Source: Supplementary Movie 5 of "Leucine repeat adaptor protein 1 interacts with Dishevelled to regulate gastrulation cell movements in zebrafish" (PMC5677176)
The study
The authors make zebrafish lacking both maternal and zygotic lurap1 (MZlurap1), which encodes an adaptor protein, and test what the gene does in cell movements and cell polarity during gastrulation.

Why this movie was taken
It is the mRNA add-back test for the mutant, to be compared with a movie of an uninjected mutant. An MZlurap1 embryo received lurap1 mRNA (100 pg in this experiment) at the 1-cell stage. Lateral cells were filmed live by differential interference contrast (grey, no fluorescent marker) at about 90% epiboly. Single panel; anterior is up and the notochord is on the right, with a label and a white dashed line in the first frame. Coloured dots mark 20 selected cells and lines trace their paths; the colours only tell cells apart. The methods give one image every 15 or 30 s for 15 or 30 min; which applies here is not stated. No clock or scale bar is printed.

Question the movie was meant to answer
How do lateral cells of a mutant given lurap1 mRNA move relative to the notochord, in direction, path shape and distance?

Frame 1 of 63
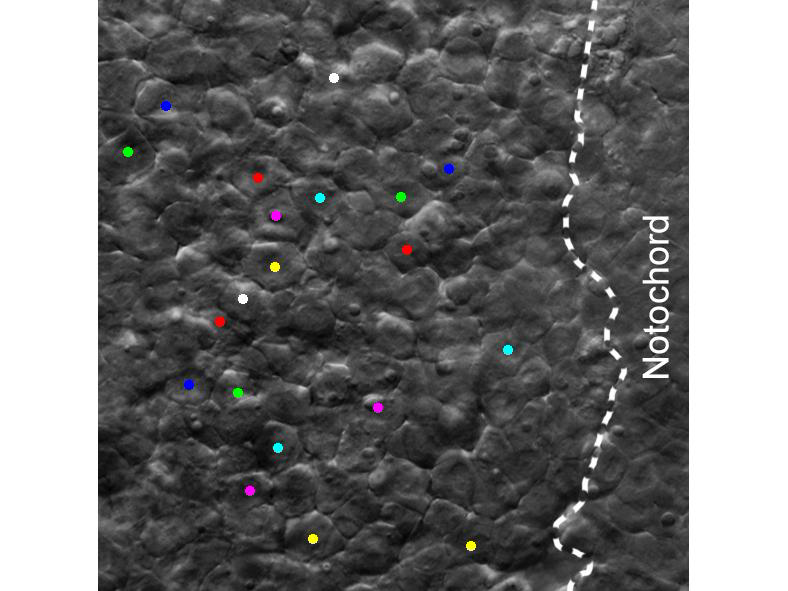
These are lateral cells of a late zebrafish gastrula, probably mostly mesoderm, lying beside the notochord, the rod of axial mesoderm on the midline. In normal embryos, such cells converge toward the midline at this stage. They stretch and align mediolaterally, extend protrusions and pull on their neighbours, so the body axis narrows and lengthens. Non-canonical Wnt/planar cell polarity signalling orients this behaviour, and actomyosin supplies the force. In migrating cultured cells, Lurap1 links the kinase MRCK to an unconventional myosin and promotes actomyosin flow, so it could plausibly couple polarity to traction here.

This embryo lacks maternal and zygotic lurap1 but received the mRNA at the one-cell stage. If losing the gene is what disturbs migration, restored Lurap1 should give straighter, more medially directed paths than in the uninjected mutant.

At the start, the lateral cells form a closely packed sheet with few obvious gaps, so each must move with or between its neighbours. Many are rounded or polygonal, while a few of the marked cells taper mediolaterally. Small round bulges on some are possibly blebs. The notochord edge is traceable but uneven. The 20 marked cells sit at varied distances from it and have no paths yet, so shape alone cannot show whether migration is rescued.

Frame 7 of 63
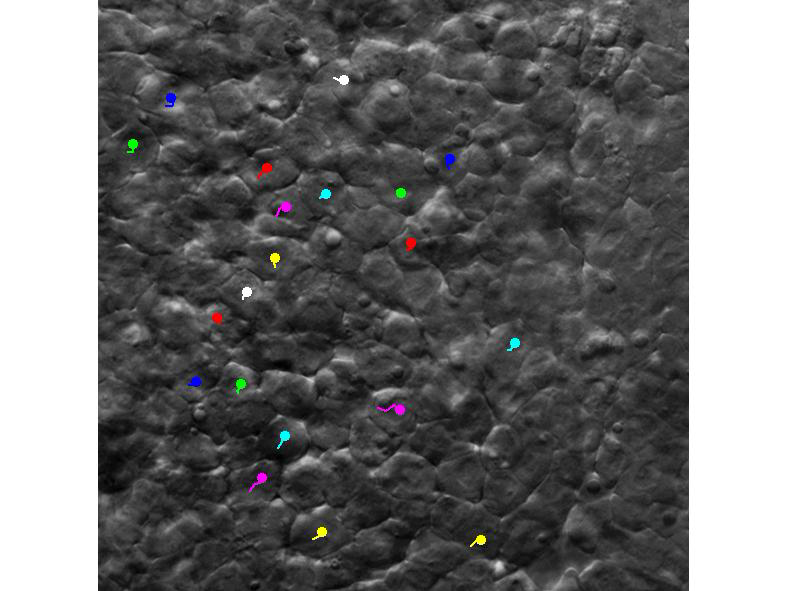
The lateral cells begin with a mostly medial and anterior shift, a tentative sign of convergence. The first four frames repeat one image, so the shift covers only three imaging steps, and each cell's fraction of a cell width does not mean a slow start. Most of the 20 marked cells end slightly nearer the notochord. One posterior cell stands out: its marker advances nearly half a cell width medially. The cell's own outline moves only about half as far, since the marker also shifts within it. The cell still leads its neighbours, suggesting active migration, probably by protrusion and traction against adjacent cells.

Elsewhere, the anterior component is widely shared and present from the first step. Two far-lateral cells first step medially, then turn anteriorly. Such common movement could reflect collective tissue flow accompanying extension, or drift of the embryo, so it cannot be credited to each cell's own motility. A few cells gain almost no medial ground, and one slips slightly away from the midline.

The sheet stays closely packed. Medial bias is compatible with restored guidance, but these paths are too short to judge rescue.

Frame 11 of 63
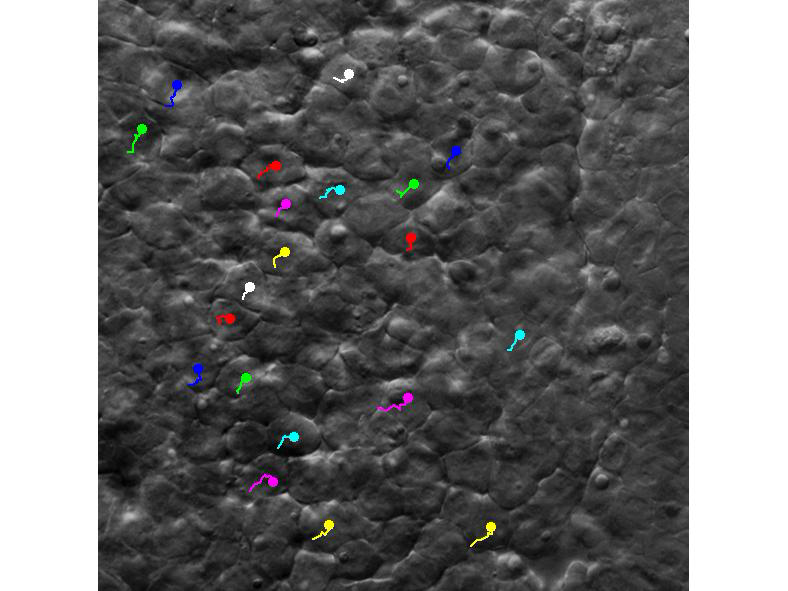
The lateral cells keep converging: 18 of the 20 marked cells gain clear medial ground and none ends farther from the notochord, although the largest gains are only about a quarter of a cell width. Two cells barely move medially, and most also shift anteriorly.

The anterior component now differs between cells. The two far-lateral cells climb strongly, while three lateral cells farther posterior move almost purely medially or drift slightly posteriorly. A simple shift of the whole embryo would carry all cells equally, so it cannot explain this variation. Cells are probably moving relative to one another, through their own traction or local tissue shear.

Direction differs from the previous interval in some cells. One that had gained no medial ground now heads medially, whereas the earlier leader turns more anteriorly and no longer outpaces the others, though its total medial gain is still the largest. The shortest bends are about as small as the scatter in marking a cell by hand, so they cannot be read as protrusions losing and renewing grip. A steady medial bias is compatible with rescue, but only the uninjected mutant can show whether Lurap1 improves it.

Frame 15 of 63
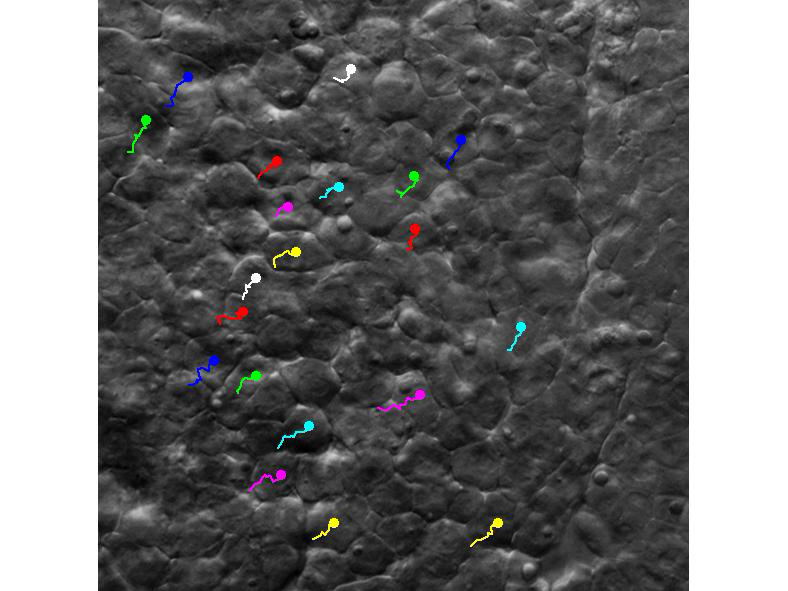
Convergence now differs by position. Lateral cells in the posterior half gain most medial ground, up to about a third of a cell width, while several anterior cells and the marked cell nearest the notochord move mainly anteriorly. That regional split probably combines active medial migration with tissue extension. Some anterior shift may still be shared drift, since surface features over the axial tissue also creep forward, by about a tenth of a cell width.

The early posterior leader resumes nearly straight medial progress and still has the longest net medial path. One lateral cell's marker steps medially, moves partway back and advances again, but the tissue around it moves medially at every step, so the cell probably advanced steadily and did not lose its grip.

Medial bias therefore persists without uniform speed or straight paths. Cells that barely converge may be locally blocked or incompletely rescued; this movie alone cannot separate those explanations.

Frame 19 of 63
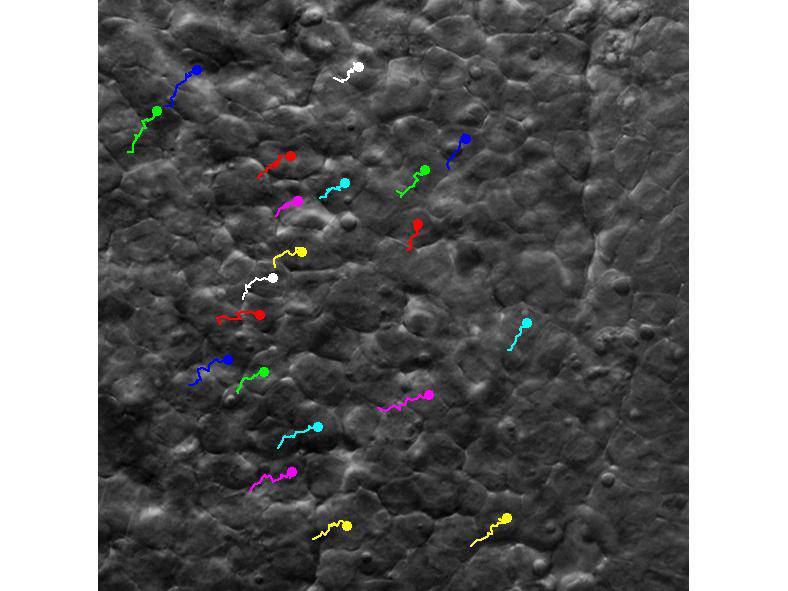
All 20 marked lateral cells now gain medial ground, and convergence is strongest in cells farther from the notochord. Three neighbouring lateral cells advance about a third of a cell width almost purely medially. One of them had climbed anteriorly along a zigzag and now turns toward the midline in successive steps. Three marked cells nearer the axis gain only about a tenth. Faster lateral cells behind slower medial ones would narrow the tissue between them, as convergence requires, probably through traction and local rearrangement. Crowding or earlier arrival may slow the inner cells.

The anterior–posterior split has weakened: several anterior cells now move more medially than anteriorly, so that pattern was probably transient. The two far-lateral cells still climb while converging. The posterior leader keeps the longest medial path, but its lead shrinks. A bulge near the notochord edge also shifts slightly the same way, so shared drift may inflate small gains, but not the larger differences between cells.

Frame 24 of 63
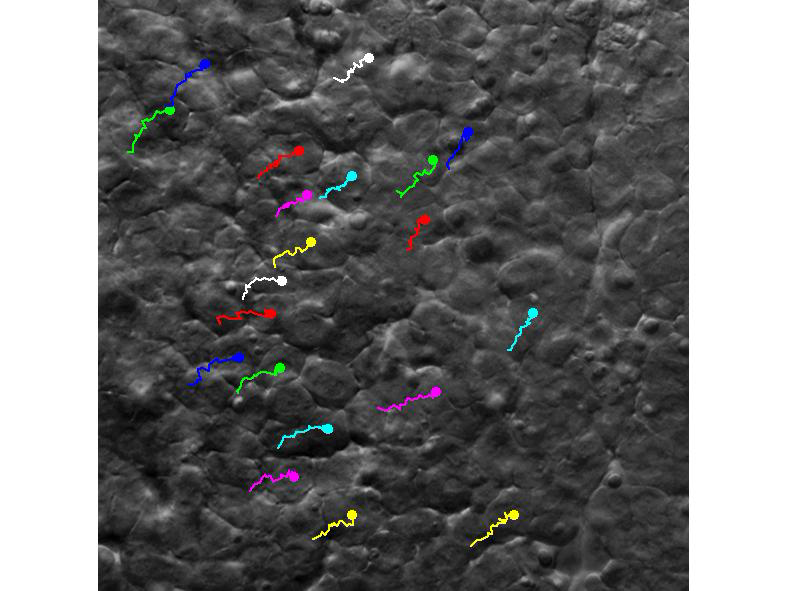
The lateral cells still converge, and those farther from the notochord still gain more on average. The fastest, in the posterior lateral group, advances about a third of a cell width almost purely medially, while most gain about a fifth. One far-lateral cell stops climbing and turns directly toward the midline, so its earlier anterior course was not fixed. This probably reflects newly oriented traction or relief of local crowding.

Progress remains uneven. One posterior cell stalls medially and slips slightly posteriorly while its neighbours advance, suggesting that it is blocked or briefly loses grip. The inner cell nearest the anterior end gains almost nothing medially and mainly moves forward. The posterior leader's margin over the next cell shrinks again.

A bulge beside the notochord edge shifts medially about as far as many inner cells, so their apparent convergence may be largely shared drift. The outer cells' extra gain is stronger evidence that tissue is narrowing, and fits rescue without proving it.

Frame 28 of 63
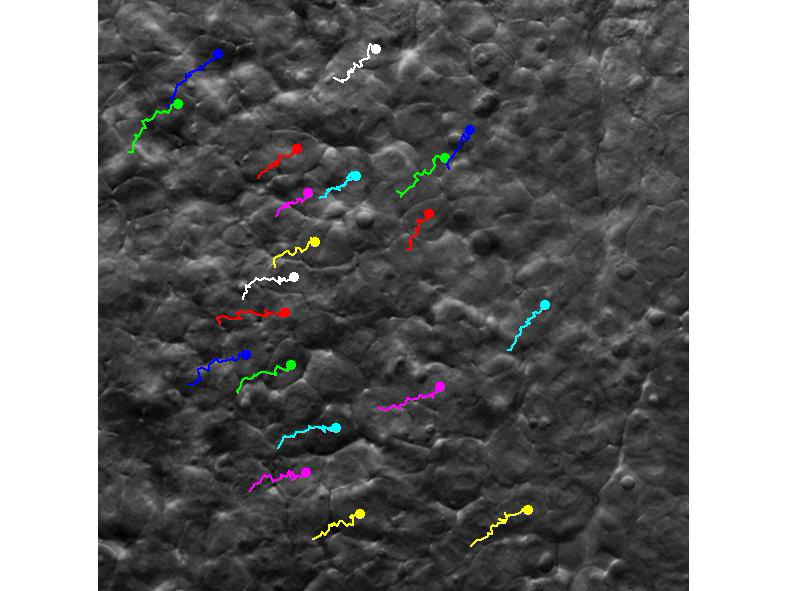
The lateral cells converge patchily, and the outer-faster pattern now weakens. Five neighbouring lateral cells in the posterior half and two cells near the notochord gain roughly a fifth to a third of a cell width medially. In a cluster of four lateral cells farther anterior the markers nearly stall, one slipping very slightly back; the halt is clearest in the two most anterior of them, where the surrounding tissue also barely moves. Local crowding or weak grip probably holds that pair, while cells beside it advance by their own traction or local shear.

One mid-lateral cell progresses steadily, almost straight toward the midline, and overtakes the earlier leader. By contrast, an inner anterior cell stays nearly still. Its marker jumps toward its stalled neighbour in the last frame, but the tissue beneath does not move with it, so this is not an advance.

The bulge beside the notochord edge also shifts medially, by up to a fifth of a cell width, about as far as the average marked cell but less than the fastest. Whether from shared drift or axial narrowing, approach to the notochord itself is therefore less certain than these path lengths suggest. The uneven movement still shows rearrangement, but does not by itself demonstrate rescue.

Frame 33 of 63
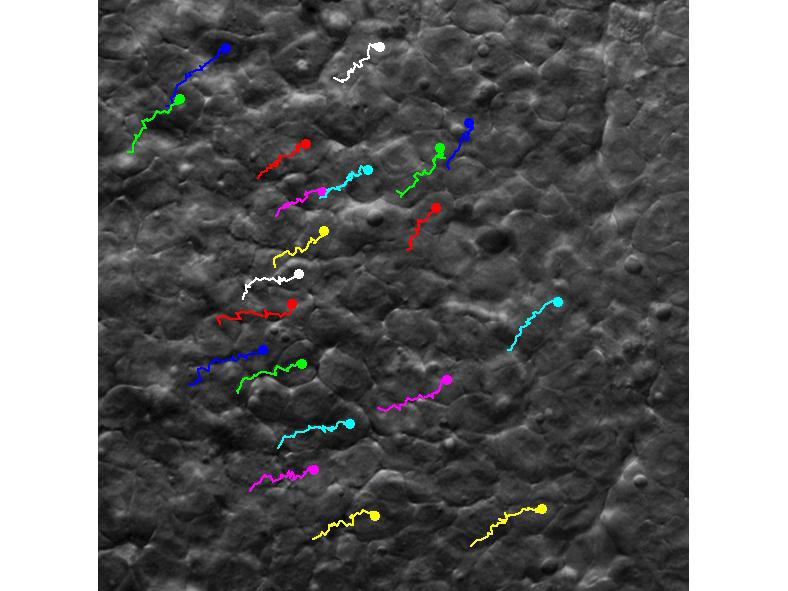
The lateral cells still mostly converge, but the two inner anterior cells move mainly forward and gain almost no medial ground. One holds its mediolateral position. The other's marker drops back at once from its one-frame medial jump and then climbs, while the tissue around it moves smoothly, so nothing was gained and lost. These two cells may be blocked by neighbours, or carried forward with the extending axis. In the lateral group that had stalled, two adjacent cells resume medial movement, each gaining a little over a quarter of a cell width, one of them mostly early in the interval. Its halt was temporary, which fits renewed traction or local rearrangement.

Farther posterior, the leading cell turns anteriorly and slows medially, while a more lateral cell behind it advances about a third of a cell width and draws level with it in total medial gain.

The notochord edge, its adjacent bulge and other surface landmarks also shift medially by about a fifth to a third of a cell width, as much as or more than many marked cells. Shared drift could account for much of this movement, so net approach to the notochord, and hence rescue, remains unproven here. The differences between neighbours are the firmer evidence of rearrangement.

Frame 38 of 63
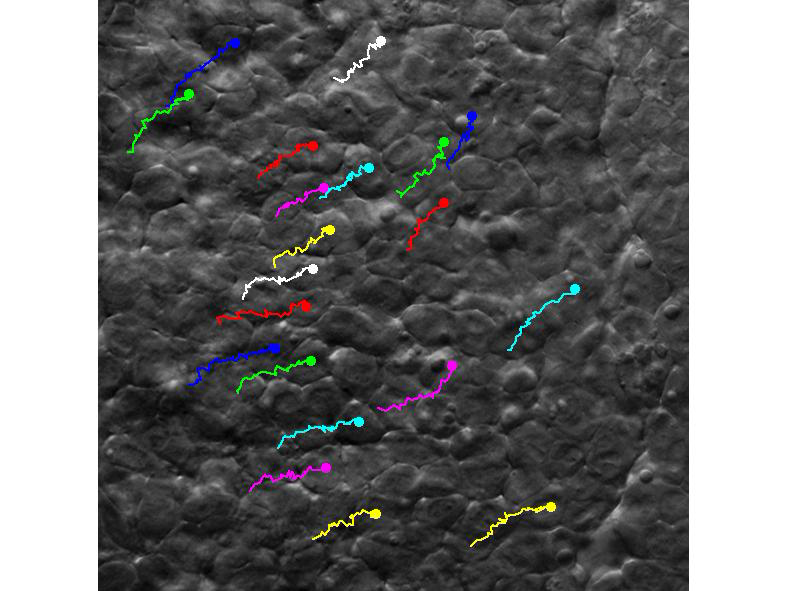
Convergence stays patchy, but some cells now outpace the axial tissue itself. The marked cell nearest the notochord at mid-level speeds up, gaining about a third of a cell width medially while also climbing anteriorly. The neighbouring bulge moves only about half as far medially, so this cell really closes on the notochord, through its own traction or local rearrangement. Three adjacent lateral cells and one farther posterior also exceed the landmarks, though by less. Among them, the leading cell resumes medial progress after its anterior detour, then dips slightly posteriorly.

Four cells barely advance medially, so relative to the moving axis they probably lose ground. Two lie in the anterior lateral group that stalled before, and a more lateral neighbour closes in behind them, consistent with local crowding. An inner posterior cell turns sharply anterior, perhaps following space or tissue flow.

The far-lateral pair moves about as the landmarks do, so shared drift could explain its advance. Directed approach is therefore present but not uniform, and rescue still needs the mutant comparison.

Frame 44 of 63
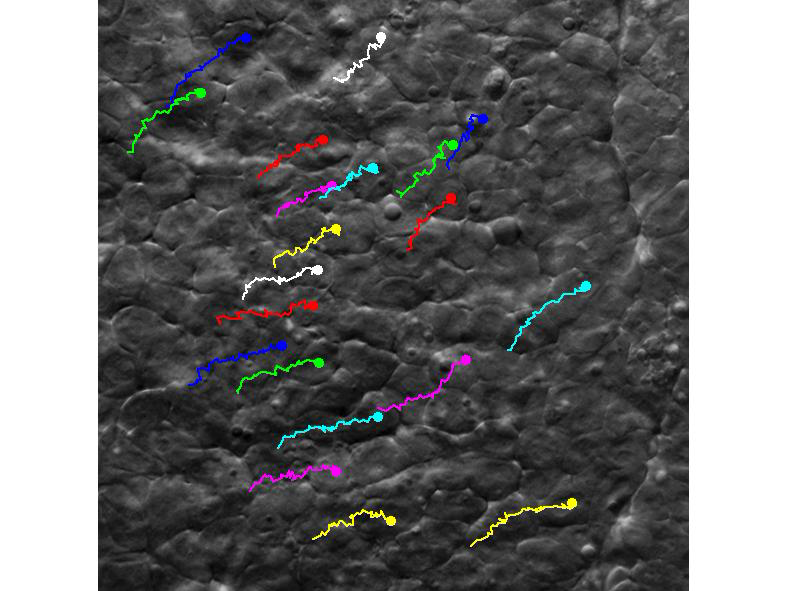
Convergence is now strongest toward the posterior end. The marked cell nearest the notochord there, and two more lateral ones, gain a third to nearly half a cell width medially in steady steps. The first two overtake the earlier leaders in total medial gain. Neighbours in the mid-lateral group gain only a tenth to a fifth, so active traction or local shear must differ among cells.

The anterior component has also weakened. Several paths run almost purely medially, and about five slip slightly posteriorly. The two inner anterior cells, which had been climbing, turn together toward the midline; this may reflect released crowding or reoriented protrusions. The most anterior marked cell makes no medial gain and only creeps forward, whereas the front cell of the lateral group advances at about the average rate.

Several posterior cells look mediolaterally elongated, as polarised gastrula cells should, but a focus change prevents calling this a new shape. It also makes the notochord edge harder to follow; the axial tissue shifts about a fifth of a cell width, less than the fastest cells, so these probably close on it. This fits restored guidance, still unevenly expressed.

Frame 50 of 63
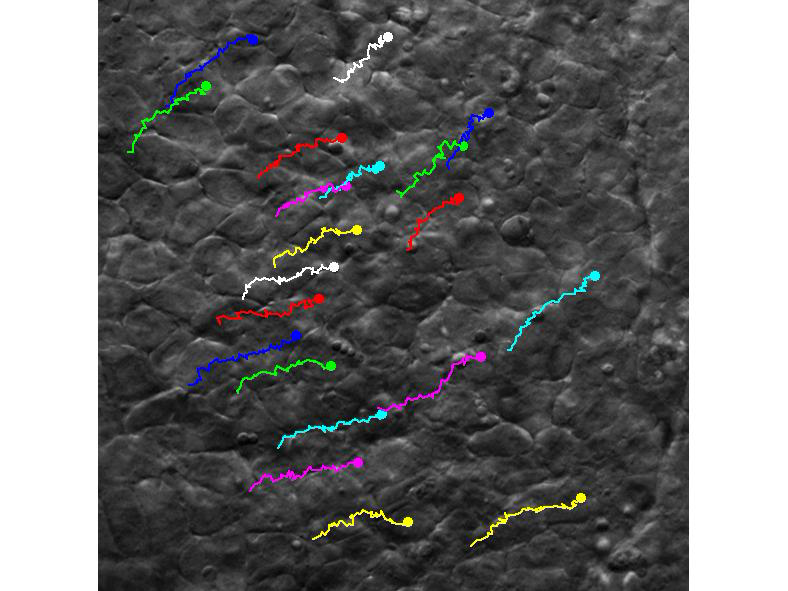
The lateral cells keep converging, but the fastest movement is no longer confined to the posterior end. Four cells in the middle and anterior lateral groups, previously average or slow, now gain about a third to nearly half a cell width. The most anterior of these doubles its previous gain, much of it late. The earlier lag in this group was therefore temporary, probably ended by new traction or local release of crowding rather than reflecting a fixed lack of polarity.

The posterior lateral cell next to one of the recent leaders advances as far, while that leader almost stops. Most cells nearer the axis gain only about a fifth, so lateral cells are closing up behind them, which narrows the tissue between. One lateral cell draws closer to its slower medial neighbour, suggesting compression or rearrangement there.

A rounded bulge among the inner cells moves about as far as they do, and so does the axial tissue, so shared drift may explain their gains, but not the faster lateral ones. The shifting focus leaves true approach to the notochord uncertain. Recovery after stalling fits restored guidance without proving rescue.

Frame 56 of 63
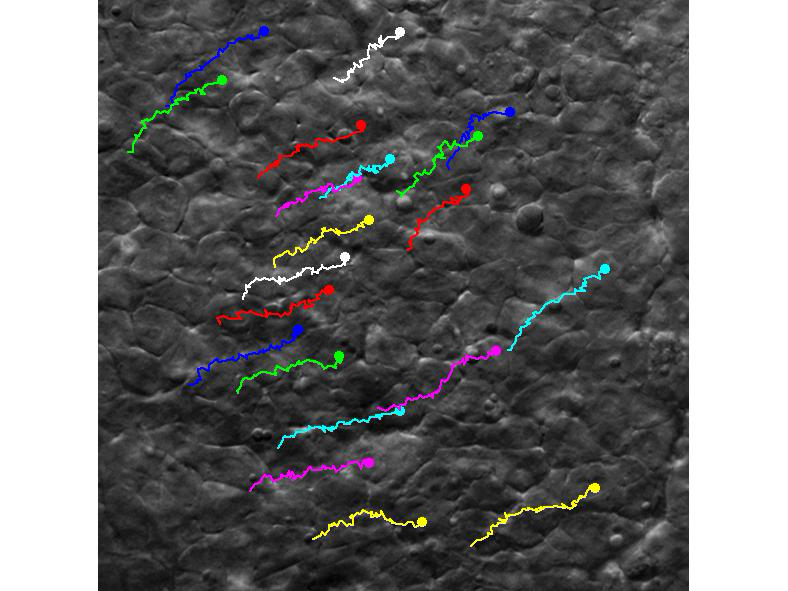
Most of the lateral cells now converge at nearly the same pace, so this interval says less about individual motility. About a dozen of the marked cells gain a fifth to a third of a cell width medially, most with an anterior component, and rounded bulges among the inner cells and the axial tissue shift by a similar amount. Shared drift or tissue flow could therefore explain much of the advance, and the renewed anterior component too.

Three markers exceed that background, gaining about two-fifths of a cell width: those on the inner anterior cell that had stalled, the front cell of the lateral group and a posterior lateral cell. Only around the posterior lateral cell does the surrounding tissue keep pace, so its own traction or local rearrangement is best supported there. One posterior lateral marker makes almost no net medial gain, but the tissue around it still moves about a fifth of a cell width, so a true halt from crowding or slipping grip is doubtful.

Over the movie so far, posterior cells have travelled farthest medially, nearly twice as far as the inner anterior cells. Directed convergence persists unevenly; rescue still depends on the mutant comparison.

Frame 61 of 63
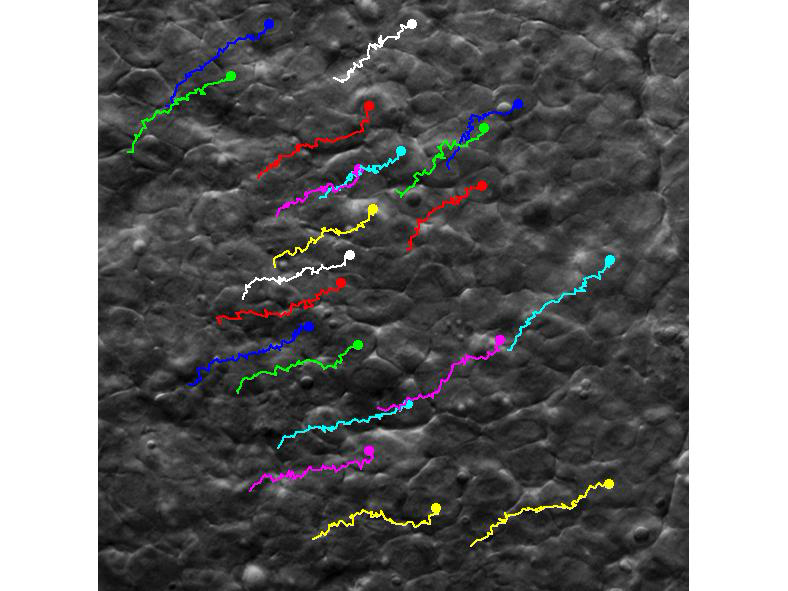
The lateral cells now move forward as much as medially: all 20 marked cells shift anteriorly, most by about a fifth of a cell width, and their paths bend forward together. The axial tissue also moves forward by about an eighth of a cell width, more at the anterior end of the field than at the posterior end, and its medial shift matches the average cell. Much of the turn is therefore shared, as drift combined with extension of the axis would produce, and a focus change limits finer comparison.

The posterior lateral cell whose marker had just stalled gains about a quarter of a cell width medially, while the more medial cell beside it gains about two-fifths and an inner anterior cell a third, suggesting local traction or released crowding. Another posterior lateral marker makes no net medial gain. One anterior lateral marker turns steeply forward, but the tissue around it moves less than half as far, so that turn may partly be a shift of the marker as focus changes.

Over the movie so far, every marked cell has ended closer to the midline in the field along a persistent path. Posterior cells gained most, roughly two and a half to three cell widths. Such directed movement fits rescue, but shared drift inflates the distances, and the uninjected mutant must supply the test.

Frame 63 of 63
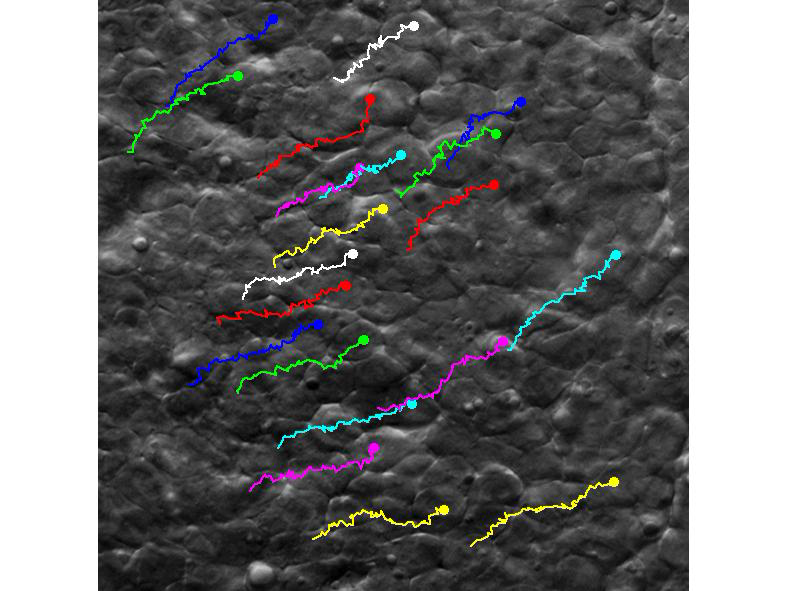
The forward turn does not last: several lateral cells now slip slightly posteriorly while others still climb, so no single rigid drift carries them all. Most still edge medially. Two neighbouring inner anterior cells advance most, about a quarter of a cell width, and one closes on the slower cell ahead of it, probably through traction or local rearrangement. Two anterior lateral cells make almost no medial gain, and one of them moves forward instead.

Over the whole movie, all 20 cells shift toward the midline in the field, by roughly one and a half to three cell widths, along persistent paths with few lasting reversals. Posterior lateral paths run mostly medially, while inner anterior and far-lateral ones run more obliquely forward. The notochord edge moves the same way by about one and a half to two cell widths, farther at its posterior end, so the true approach averages only about two-thirds of a cell width and is near zero for the most anterior inner cells. The cells therefore show sustained directional bias, consistent with rescue by lurap1 mRNA, but only the uninjected mutant can show how much Lurap1 restored.

